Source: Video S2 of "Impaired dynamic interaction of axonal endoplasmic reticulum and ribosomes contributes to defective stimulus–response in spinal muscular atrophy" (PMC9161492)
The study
The authors culture motoneurons from the lumbar spinal cord of E13.5 mouse embryos, from a mouse model of spinal muscular atrophy lacking mouse Smn (Smn-/-;SMN2tgtg) and from controls (Smn+/+;SMN2tgtg). They examine the endoplasmic reticulum (ER) and ribosomes in axonal growth cones.

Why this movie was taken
It is the control-genotype example (Smn+/+;SMN2tgtg) for ER imaging in growth cone filopodia, to be set beside a matching movie of Smn-deficient cells. The neuron expresses mCherry-KDEL (mCherry-ER) from a lentivirus, which marks the ER; it is shown in grey, brighter where there is more signal. Single panel, live epifluorescence with a 60x objective, at 37 °C after 6 days in culture, in Tyrode's solution with 5 ng/ml BDNF. Stated imaging is one frame every 2 s for 15 min; the printed clock runs from 00:00 to 15:00 (min:s). The file has only 271 frames, so some may have been dropped. No scale bar is visible.

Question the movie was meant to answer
How does the ER in the growth cone filopodia of a control motoneuron behave over 15 min?

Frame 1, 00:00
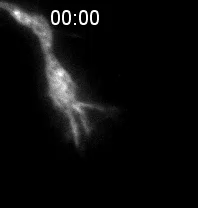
This is the end of a motoneuron's axon, where the ER arrives as a continuous membrane network from the cell body and spreads into the growth cone. mCherry-KDEL sits in the ER lumen, so it reports where ER is, not where the plasma membrane or actin ends. In mouse hippocampal growth cones, ER networks are common in the microtubule-rich central domain and very rare in the actin-dominated periphery, whose filopodia are built on actin bundles [PMC9016625]. ER probably enters filopodia by following stray microtubules or by actin-based transport. ER there could supply calcium, lipid and locally made membrane proteins near the sites where the axon senses its surroundings. The movie asks how readily control ER enters, leaves and remodels within these filopodia, as the reference for Smn-deficient cells.

At the start, ER fills the distal axon and the swollen growth cone core, with denser patches in both, probably stacked or tightly packed membrane; epifluorescence also sums thickness, so single tubules are not resolved. ER already extends into three filopodium-like processes at the leading end, two of them sharing a bright base. Signal fades toward their tips, fitting thinner or sparser ER there. Whether these strands are stable or moving cannot be judged from one frame.

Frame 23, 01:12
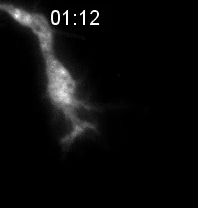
The ER at the leading end reorganises within about a minute, while the ER of the axon shaft barely changes, so the fast remodelling is peripheral. The two forward strands draw together over the first 20 to 35 s into one trunk. By 01:00 its far end forks, and by 01:12 the two arms have spread widely apart. Probably the filopodia swing and merge at their bases through actin flow, carrying their ER with them, and ER then enters newly opened arms along actin or stray microtubules. A membrane label alone cannot separate filopodial movement from ER sliding inside it.

The sideways process loses most of its ER signal, yet a faint thread now reaches farther out. This fits ER withdrawing or thinning along a process that persists, though a focus shift could contribute. ER in the core becomes denser near its front, perhaps partly from this withdrawal. A faint ER-containing side process on the axon shaft stays in place.

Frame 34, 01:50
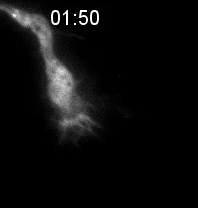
The ER at the leading end changes from a forked trunk into a broad fan with several thin extensions. Between 01:12 and about 01:30 the trunk shortens and widens as the fork draws back toward the core, and its left arm hooks and folds. By 01:36 fainter ER fills the gap behind the fork, and by 01:50 the arms form a crosswise band with thin strands projecting forward, two of them nearly parallel on one side. Probably a thin lamellar veil spreads between the filopodia and ER moves into it, while actin retrograde flow pushes the ER into the crosswise band. The strands would then be ER entering or remaining in filopodia, but no actin or membrane marker confirms this.

The dense patch at the core's front disperses as the fan fills, so it may have supplied some of that ER, although a focus change could also soften it. The sideways process loses almost all its remaining ER signal, continuing its earlier withdrawal. The axon shaft's ER stays largely unchanged.

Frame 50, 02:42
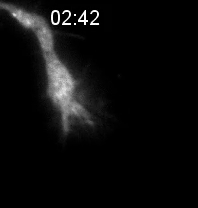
The ER at the leading end condenses from a fan into two distinct branches, so its extensions here are short-lived arrangements that re-form within tens of seconds. Between 01:50 and about 02:16 the crosswise band draws back and joins the core ER, as expected if actin retrograde flow sweeps it rearward, while thin strands persist on one side and one faint thread reaches farther out at 02:16. From 02:26 diffuse ER on the opposite side gathers into a strand, which by 02:42 is a straight, well-filled prong with a fainter tip. The remaining strands converge into a shorter, thicker branch. Probably the veil between the filopodia collapses and ER bundles along the actin or microtubules that remain, though new ER may also enter from the core.

Faint rays of ER also appear along the core's flank around 02:06 to 02:32, then blur into haze, suggesting sparse or out-of-focus ER there. The densest core ER now lies nearer the branch bases, consistent with ER shifting forward. The axon shaft keeps its overall ER layout.

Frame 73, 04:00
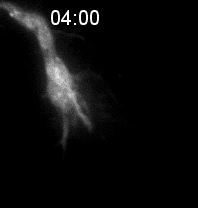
The ER settles into two lasting extensions. Both branches persist for the whole 78 s, so not every arrangement here is as short-lived as the earlier fan suggested. They still remodel: the ER in the sideways-leaning branch thins to a point by 02:56, broadens, then from 03:20 gathers into a narrow, well-filled strand that swings toward the axon's axis. By 04:00 this strand joins a dense streak along the core's flank, fitting ER drawn along a microtubule bundle entering the filopodium, though actin-based transport is also possible. The other branch shortens until about 03:20, then its ER stretches into a longer, thinner strand that ends in a faint thread, probably as a limited amount of membrane spreads along a lengthening process.

Sparse ER rays fan from the flank at 02:56 to 03:10, then largely fade into haze, consistent with brief filopodial entry or focus drift. The densest core ER shifts rearward and toward this flank, while the shaft and its side process stay stable.

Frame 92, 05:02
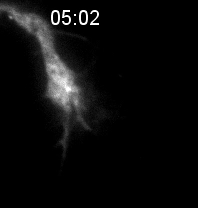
The ER gathers into a compact dense focus at the base of the sideways branch, while both extensions persist. The flank streak condenses between 04:00 and 04:20, and the focus then drifts steadily rearward into the core through 05:02. This slow movement fits membrane packed at the filopodium's base and carried back by actin retrograde flow, although motor-driven transport could do the same. The branch ahead of it dims, bends and broadens at its base, so some of its ER may have fed the focus.

The other branch instead extends farther as a thin strand, past a short side spur that stays almost in place. Probably ER advances along a lengthening filopodium with an anchored side branch. Neighbouring extensions thus behave differently, pointing to local control rather than uniform withdrawal.

ER also bridges the space between core and shaft. By 04:12 a faint thread bends from the shaft's side process while a ray from the core's flank points toward it, and by about 04:36 the two form a very faint, nearly continuous arc. A flank filopodium and the shaft process probably meet or cross, though a single curved process is possible. The shaft's dense patch spreads and the ER-poor neck behind the core fills, suggesting ER redistribution or a change in axon shape.

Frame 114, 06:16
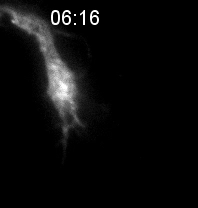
The ER in the sideways branch collapses and re-forms within about a minute, while the other branch persists. The sideways strand shortens by 05:16, curls into a loop at 05:26 and disperses into a faint veil by 05:40. Beside it, a separate faint streak tapers by 05:30 to 05:40 into a long thread reaching well beyond the strand, then fades by about 06:00, so sparse ER still extends while the brighter strand folds. From 06:02 a narrow strand re-emerges, and by 06:16 a cross-link to the neighbouring branch encloses an ER-poor gap. Probably the filopodium folds back into lamellar membrane, then ER re-enters along remaining actin or microtubules.

In the persisting branch, ER thins near the base by 05:52, leaving a denser stretch around the spur. This stretch then moves steadily toward the core, fitting retrograde flow, although filopodial shortening could contribute. The dense focus also continues rearward and broadens within the core, as expected if packed membrane loosens there.

The faint ER arc between the shaft's side process and the core's flank sharpens to a continuous loop around 05:06 to 05:40. Its part nearest the core then dims, while the part nearest the side process rounds and strengthens by 06:16, suggesting sparse ER shifting along it.

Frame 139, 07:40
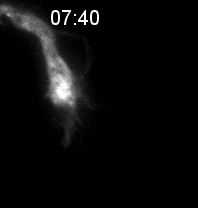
The ER withdraws from the leading extensions and packs more tightly within the core, leaving only sparse ER ahead of it. The sideways strand first straightens and lengthens by 06:30, then its ER dims, folds into a small loop by 07:00 to 07:12, and merges with the core's flank by 07:26. This fits a filopodium folding back under actin retrograde flow. The other branch loses its bright connection to the core but keeps a faint far strand, which briefly forks at 07:26 and becomes a dim, broader trunk by 07:40. ER thus thins without fully leaving, although some dimming could be defocus. The dense focus grows in area by roughly half instead of loosening further. The core's total signal does not rise meanwhile, so most of this packing is probably rearrangement of ER already there; display saturation could hide a small gain from returning membrane.

The core end of the ER arc beside the shaft refills, so by 06:42 the arc again runs from the side process to the core's flank and stays there through 07:40, probably as sparse ER returns along a persisting process. New sparse rays leave the flank at 07:40. Small ER-poor spots at the core's rear may be organelles excluding ER.

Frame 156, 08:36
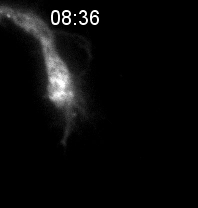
The ER packed in the core now loosens and spreads, reversing the build-up of the previous interval, while little of it returns to the leading extensions. The dense focus broadens by 08:00 and from 08:16 breaks into patches around ER-poor gaps. By 08:36 it is an irregular mesh with a dense band along the core's front, and the rear of the core is better filled. Probably stacked membrane unfolds into more open network as microtubules and motors redistribute it, although a focus change could soften the focus too.

The forward trunk narrows into a thin strand with a briefly splayed tip at 08:06, then ends in a small knob by 08:36. This fits sparse ER bundling in a filopodium as the surrounding veil thins. Flank rays fade by 08:06, but a diffuse streak later spreads forward there.

The side process's ER arc persists but bows outward and rounds, while its stretch nearest the core fades. The process itself is probably bending, and its ER has not visibly filled it further.

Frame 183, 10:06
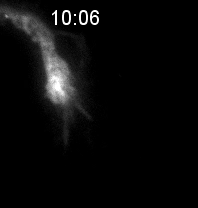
The ER re-enters the sideways territory while the core packs its ER again, so extension and central accumulation can occur together. The diffuse flank streak resolves into short strands by 08:52. One bends outward by 09:20, then straightens and lengthens into a narrow prong by 10:06. Probably a filopodium emerges from a collapsing veil and ER follows its actin or a stray microtubule. A shorter strand beside it appears by 09:20 and is largely lost by 10:06, whereas the forward strand fades around 09:20 but recovers, suggesting ER refilling a persistent process or a brief focus shift.

In the core, the rear patch and front band join along one side by 09:20 and fuse into one elongated focus by 09:36. The loosened mesh was therefore temporary, probably as motors and retrograde flow repack membrane.

The side process's arc becomes angular. ER briefly concentrates up to its bend around 09:36, then thins, while the part beyond turns diffuse and shifts toward the axon, fitting a bending process with sparse, mobile ER.

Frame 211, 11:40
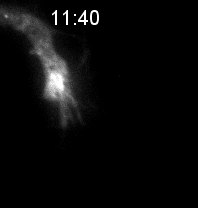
The ER of the sideways branch goes through another cycle of collapse and re-entry, while the core keeps packing its ER. The prong first loses its visible link to the core by 10:36, then shortens and hooks by 10:52 and folds into a diffuse veil at the flank by 11:10. By 11:40 a narrow strand emerges there, pointing more nearly forward. Repetition in this territory supports a filopodium folding into lamella, with ER re-entering along surviving or new actin or microtubules. The forward strand's ER meanwhile shortens into a broader, split trunk with only a very faint thread ahead.

In the core, the elongated focus compacts and brightens slightly rearward, beside sharper ER-poor spots. Total core signal does not rise, so ER already in the core is probably repacking around excluded organelles rather than taking in much returning membrane.

The shaft changes too: its ER dims as the neck broadens, and a small bulge on its edge shifts toward the core and becomes a short spur by 11:40. Probably a swelling travels forward and sprouts a protrusion that ER enters. The side process's ER arc persists faintly.

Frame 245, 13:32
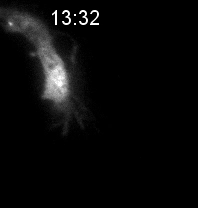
The forward filopodium's ER goes through a full cycle of extension and retreat, while the ER packed in the core loosens again. The split trunk narrows into one strand by 12:16 and lengthens until 12:56, when its tip hooks. By 13:12 the strand buckles and a crosswise thread appears near its end, and by 13:32 only short, dim, splayed strands remain. Probably ER advances along a growing actin or microtubule core, then folds back as the filopodium collapses. The sideways strand swings outward by 12:00, then thins as its base rounds into a flank bulge that merges with the core by 12:56.

The dense focus shrinks toward this flank by 12:36, then spreads into a broader, dimmer mesh, so packing is reversible; bleaching may add to the dimming.

The side process's arc draws in toward the axon, with ER gathered into a short stretch, suggesting a shortening or bending process. The shaft spur persists as a small knob. Farther back, a bright ER spot advances slowly with a bulging shaft, supporting a swelling moving forward.

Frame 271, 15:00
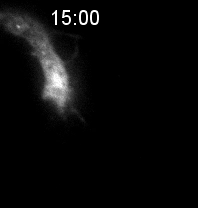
The core ER packs and spreads again while ER in the filopodia keeps turning over, so the growth cone's ER stays mobile to the end. The splayed strands extend and multiply by 14:02. The forward ones then fade to a sparse far thread, while the sideways strand stays well filled, becomes long and thin by 14:46, and is fainter by 15:00. Meanwhile the core mesh condenses into a bright focus by 14:30. It then softens as a broad wedge of ER pushes forward, probably microtubule-carried membrane entering a lamella where forward strands had been.

The side process's arc swings outward, and by 14:06 to 14:10 its thread again reaches the core's flank, outlining a loop that lasts to 15:00. The thread meets the straight process just short of its tip, so it may be a branch or a separate flank filopodium; contact and ER fusion cannot be shown. The shaft spur flattens, and the bright ER spot advances in steps, consistent with transport or a moving swelling.

Over 15 min, these control filopodia repeatedly gain and lose ER within tens of seconds but end with far less: signal ahead of and beside the core falls by about 90%, while the core's total stays within about 10%. Bleaching alone cannot explain so uneven a loss, though the display's dark cutoff exaggerates it.

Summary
The motoneuron's axon supplies ER to a growth cone core that stays ER-rich throughout, while the ER in its filopodia is sparser, short-lived and progressively lost. At 00:00 mCherry-KDEL marks ER in three leading extensions. These merge, fork and fan out by 01:50, then condense into two branches by 02:42. The sideways branch loses and regains its ER repeatedly (collapse near 05:40, strand back by 06:16; withdrawn by 07:26, prong by 10:06; folded by 11:10, strand by 11:40). The forward extension keeps some ER longer, but thins, lengthens, splits and buckles before a broad ER wedge forms near it by 15:00. Across these cycles, signal ahead of and beside the core halves by about 06:00 and is down about 90% by 15:00, while the core's total stays within about 10%. In the core, ER packs into a dense focus (05:02 to 07:40), loosens (08:36), repacks (09:36 to 11:40), spreads (13:32) and condenses again (14:30). Probably microtubules and motors bring ER forward, actin guides its entry into filopodia, and retrograde flow and filopodial folding return it. None of these was labelled.

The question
In this control growth cone, ER enters filopodium-like extensions, lengthens, branches, thins and withdraws within tens of seconds, and often re-enters the same territory. Neighbouring extensions behave differently, which suggests local control. The stretches 01:12 to 02:42, 05:02 to 06:16, 08:52 to 11:40 and 12:16 to 13:32 show this best. The movie answers the question partly. Rapid ER remodelling is clear, but without a membrane or actin marker, ER moving inside a filopodium cannot be separated from the filopodium itself moving. Filopodial ER also declines overall, far more than the core or the shaft (about 30% down), so uniform bleaching cannot account for it; a focus change and the display's dark cutoff may exaggerate it. Whether the filopodia retracted or only lost ER is unknown. One cell cannot give a population rate or a comparison with Smn-deficient cells.

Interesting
1. The core's ER packs and loosens reversibly over minutes with little change in its total signal, so this is mostly rearrangement within the core. It could also be a membrane reserve exchanging with the periphery, but packing accompanied both withdrawal (07:40) and extension (10:06), and the core did not gain what the periphery lost. Confidence is high for the cycles in signal, low for the cause, partly because the brightest ER saturates the display. Photoactivating ER in the core during confocal imaging, with a cytosolic volume marker, would test it.

2. A faint ER arc joins the shaft's side process to the core's flank. It forms by about 04:36 as a thread from the process and a ray from the flank approach each other, dims near the core by 06:16, refills by 06:42, later draws in toward the axon, and outlines a loop again from about 14:06 to 15:00. It could be a flank filopodium meeting the process, or one curved process touching its own growth cone. Confidence is moderate for the arc, low for contact. A membrane marker and bleaching the thread would test contact and ER continuity.

3. The narrow neck behind the core gains about 65% in signal and nearly doubles in width, while signal falls by about half farther back in the shaft; late on a bright ER spot advances with a bulge. This could be a travelling swelling carrying ER and organelles, although the shaft also shifts sideways. Confidence is moderate. Imaging membrane, microtubules and mitochondria together, with and without brief nocodazole, would test it.

